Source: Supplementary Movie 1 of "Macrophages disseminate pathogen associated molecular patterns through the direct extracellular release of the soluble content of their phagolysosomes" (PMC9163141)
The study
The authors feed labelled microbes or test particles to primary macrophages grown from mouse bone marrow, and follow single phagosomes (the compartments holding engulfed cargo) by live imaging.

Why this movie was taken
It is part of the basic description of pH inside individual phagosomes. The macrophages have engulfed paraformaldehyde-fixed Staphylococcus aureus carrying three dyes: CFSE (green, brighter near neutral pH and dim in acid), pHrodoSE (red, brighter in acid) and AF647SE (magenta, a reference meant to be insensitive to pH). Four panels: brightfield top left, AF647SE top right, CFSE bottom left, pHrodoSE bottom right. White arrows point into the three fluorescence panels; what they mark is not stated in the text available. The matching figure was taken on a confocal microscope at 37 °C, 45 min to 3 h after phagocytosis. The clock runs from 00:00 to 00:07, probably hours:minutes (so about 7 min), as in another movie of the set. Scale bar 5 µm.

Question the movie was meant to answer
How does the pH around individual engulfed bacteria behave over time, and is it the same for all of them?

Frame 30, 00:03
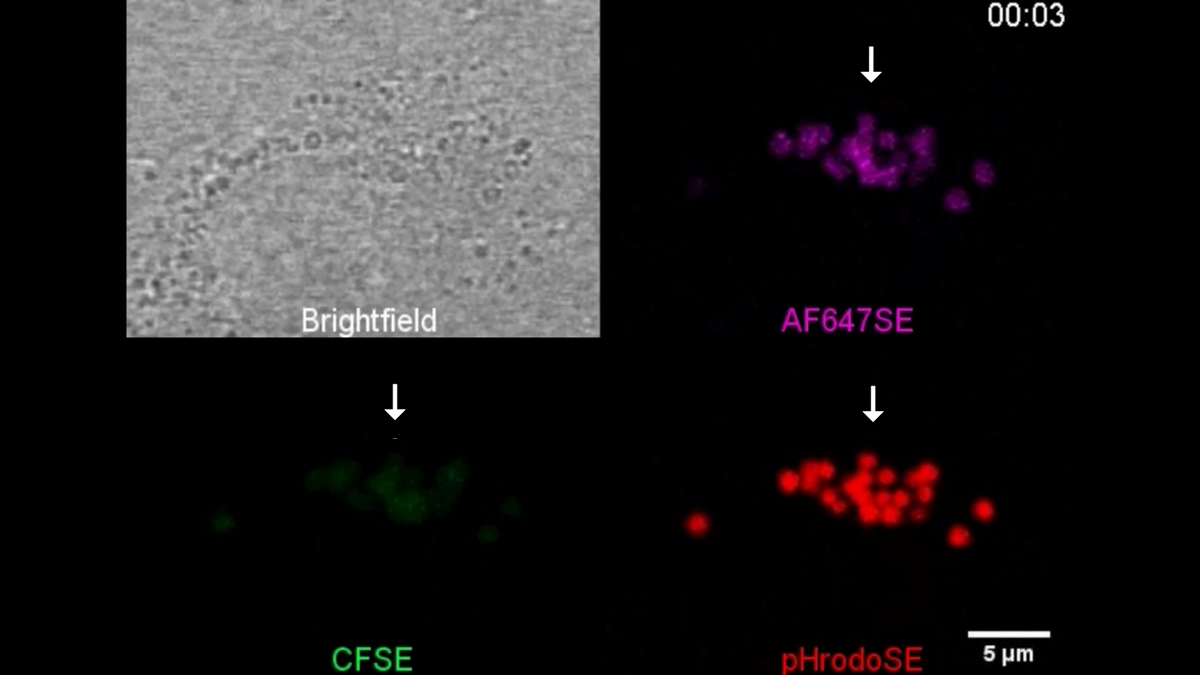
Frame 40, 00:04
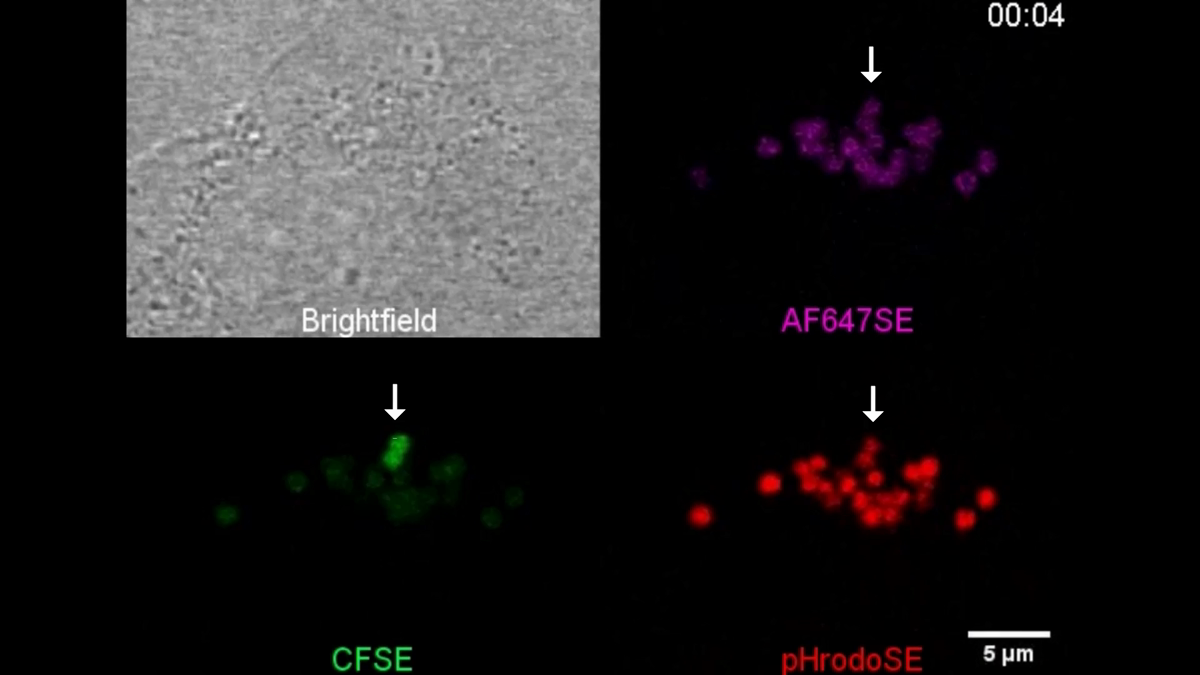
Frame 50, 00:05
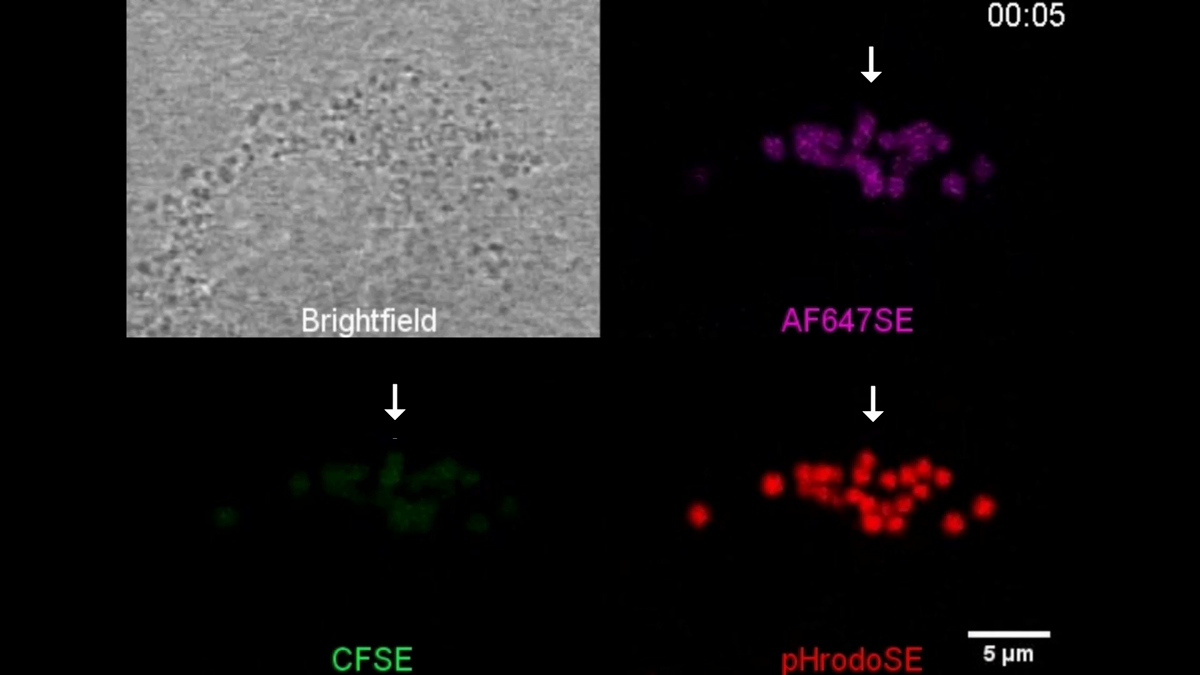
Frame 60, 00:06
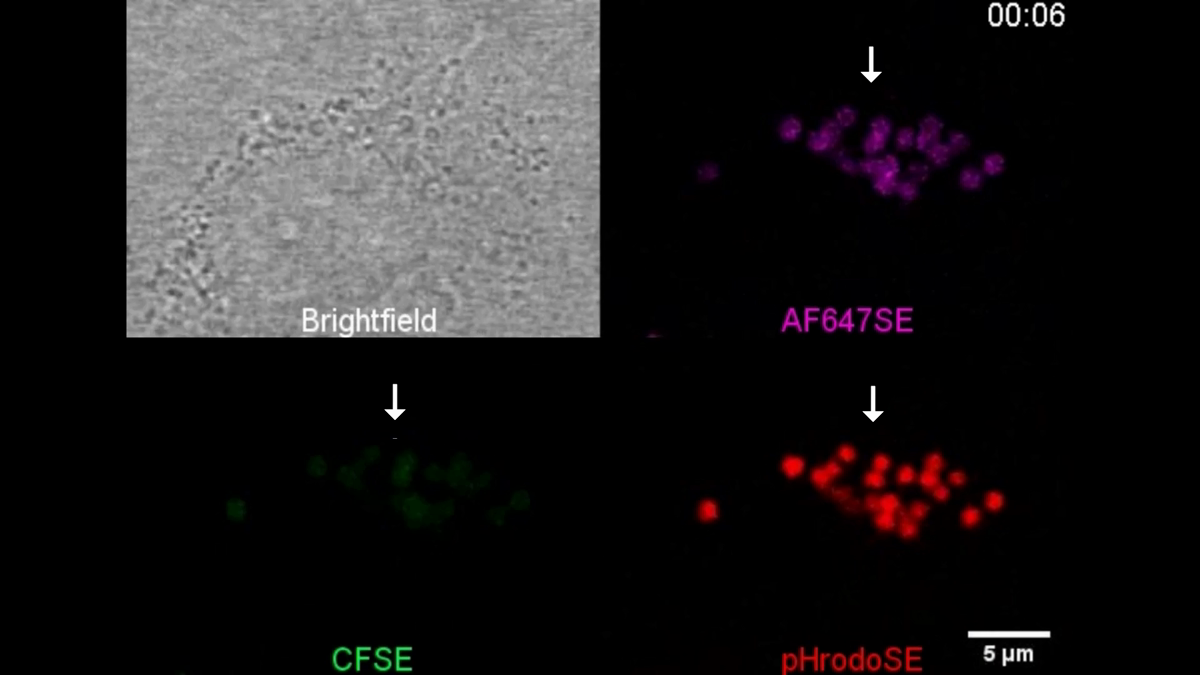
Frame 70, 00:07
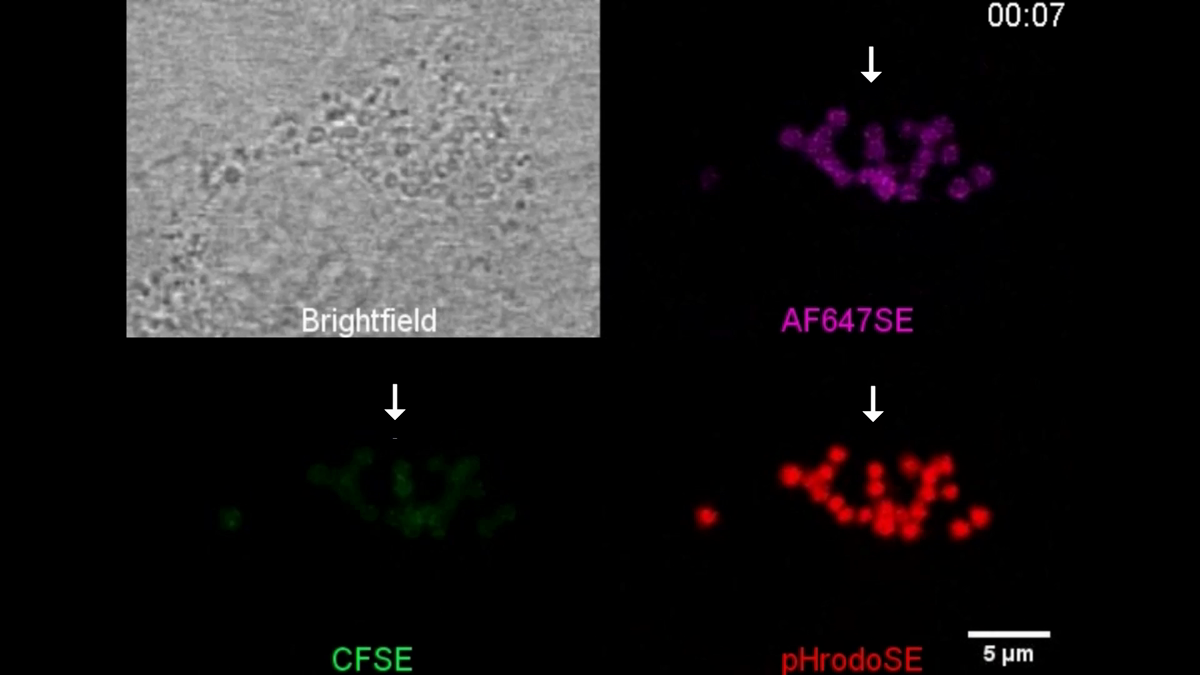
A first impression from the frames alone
The compartment is acidic again by the next clock reading and stays so. Seen: CFSE loses more than three-quarters of its flare by 00:05 and stays faint at 00:06 and 00:07, with strong pHrodoSE. Inference: the membrane resealed or pumping resumed quickly, so acid loss was not terminal damage. A self-repairing, repeatable release of phagosome content would look like this. Recovery by fusion with acidic lysosomes is an alternative. The bright state is sampled once, so its true duration could be seconds or nearly two minutes.

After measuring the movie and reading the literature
Neutral compartment turns mostly acidic again within one minute
In the one event in this movie, a pair of engulfed bacteria briefly loses its acid surroundings and is largely acidic again at the next reading a minute later, which is the result the paper itself reports and plots from this same cell.

What could not be tested comes first: this movie has no content tracer, membrane marker, bafilomycin or neutralising control, and one image a minute. It can show that acidity came back, not how.

Macrophages acidify the compartments that hold engulfed bacteria. The first reader noticed that one compartment, having lost its acid, was acidic again by the next clock reading. That holds for the one event in this movie, with a limit: recovery is large but not quite complete.

The file contains eight real images. In the upper coccus under the arrow, CFSE, which is dim in acid, went from 14 to 132 at 00:04, then 26, 27 and 27. pHrodo, bright in acid, went 181, 119, 178, 193, 196, and the reference dye persisted. The CFSE/pHrodo ratio was 1.09 at the flare, when no other measured coccus exceeded 0.204; afterwards it was 0.13-0.14, at the upper edge of the other cocci. The lower coccus behaves alike.

Some measurements go against a clean reading. CFSE relative to AF647 does not return to its earlier level. pHrodo also dipped at 00:02 without a flare, and its dip at 00:04 is hardly outside that once divided by AF647. The event therefore rests mainly on CFSE.

In the yeast movie CFSE flares and falls in the same way (31, 133, 18), but the pHrodo of the whole cluster does not recover in step. In the bead movie, pHrodo returns in 2 of 4 beads, after 30-40 minutes; leakage of saturated green into red is a possible cause. One-minute recovery should therefore not be extended beyond the CFSE events counted.

The cause is inferred. The paper favours brief fusion with the plasma membrane followed by fission: a lumen tracer is lost as CFSE flashes, and cytosolic GFP stays out except after deliberate rupture. Repair of a tear, the first reader's resealing, is the main rival; the authors themselves had earlier attributed such events to instability with repair. Pumping and lysosome fusion remain unseparated, although fusion ability is kept.

Figure 1a plots this very event, including the slightly incomplete return, and the text reports rapid re-acidification and repeated cycles. Westman et al. described similar pH flashes around growing Candida. The observation is real and already the paper's stated result. What remains is whether speed and completeness of recovery vary between events, which these display-scaled movies cannot settle.

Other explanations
1. Transient membrane tear and repair (the first reader's resealing; Westman et al.): about 25% as the cause. For: similar pH flashes in Candida phagosomes. Against: fixed cargo does not grow, and the paper's GFP and substrate assays favour an opening to the outside. Not testable in this movie.
2. Transient stop of pumping, or proton leak, without opening: about 10% as the cause; no measurement here excludes it.
3. CFSE bleached or lost in the flare instead of acid-quenched: about 5%. Against: raw pHrodo rises from 119 to 178-196 and AF647 persists. The pHrodo/AF647 support is clear only at 00:06 and 00:07. The decisive test (neutralising afterwards) was not done.
4. Identity swap or focus change: about 5%. The column moves about 13 px (about 0.65 µm) between readings and pre-flare identity of the lower coccus is uncertain, but no other coccus is bright green at 00:05 (20 peaks).

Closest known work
PMC9163141 (source paper, opened): the same cell, event and conclusion on pH; nothing of the observation is left as new.
PMC6134096 (Westman et al. 2018, opened): the nearest independent result. Macrophage phagosomes show transient pH flashes, up to 6 each, imaged every 5 s, explained by tears and repair with unshown preliminary evidence for LAMP-positive fusion. Differs: live growing C. albicans in RAW cells, with damage as the cause; here fixed S. aureus in primary macrophages.
PMC7713255 (commentary, opened): lysosome insertion keeps Candida phagosomes intact; no one-minute pH recovery in the passages read.

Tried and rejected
Frame-wide brightness change: present, too small. Different coccus taking the place: no other bright coccus. Bleaching: unlikely but not strictly excluded. First crop of Movie 2 missed the cells, redone. Panel alignment by phase correlation failed for green, replaced by direct correlation, r = 0.91 and 0.93. In a check the nearest peak at 00:01 was a different coccus, so that value was not used. Several 'tracks' in Movie 3 are text labels and were ignored. pHrodo as an independent proof of the flare: not clear after dividing by AF647 here, and absent from the whole-cluster value in Movie 2, where only one member flashes.

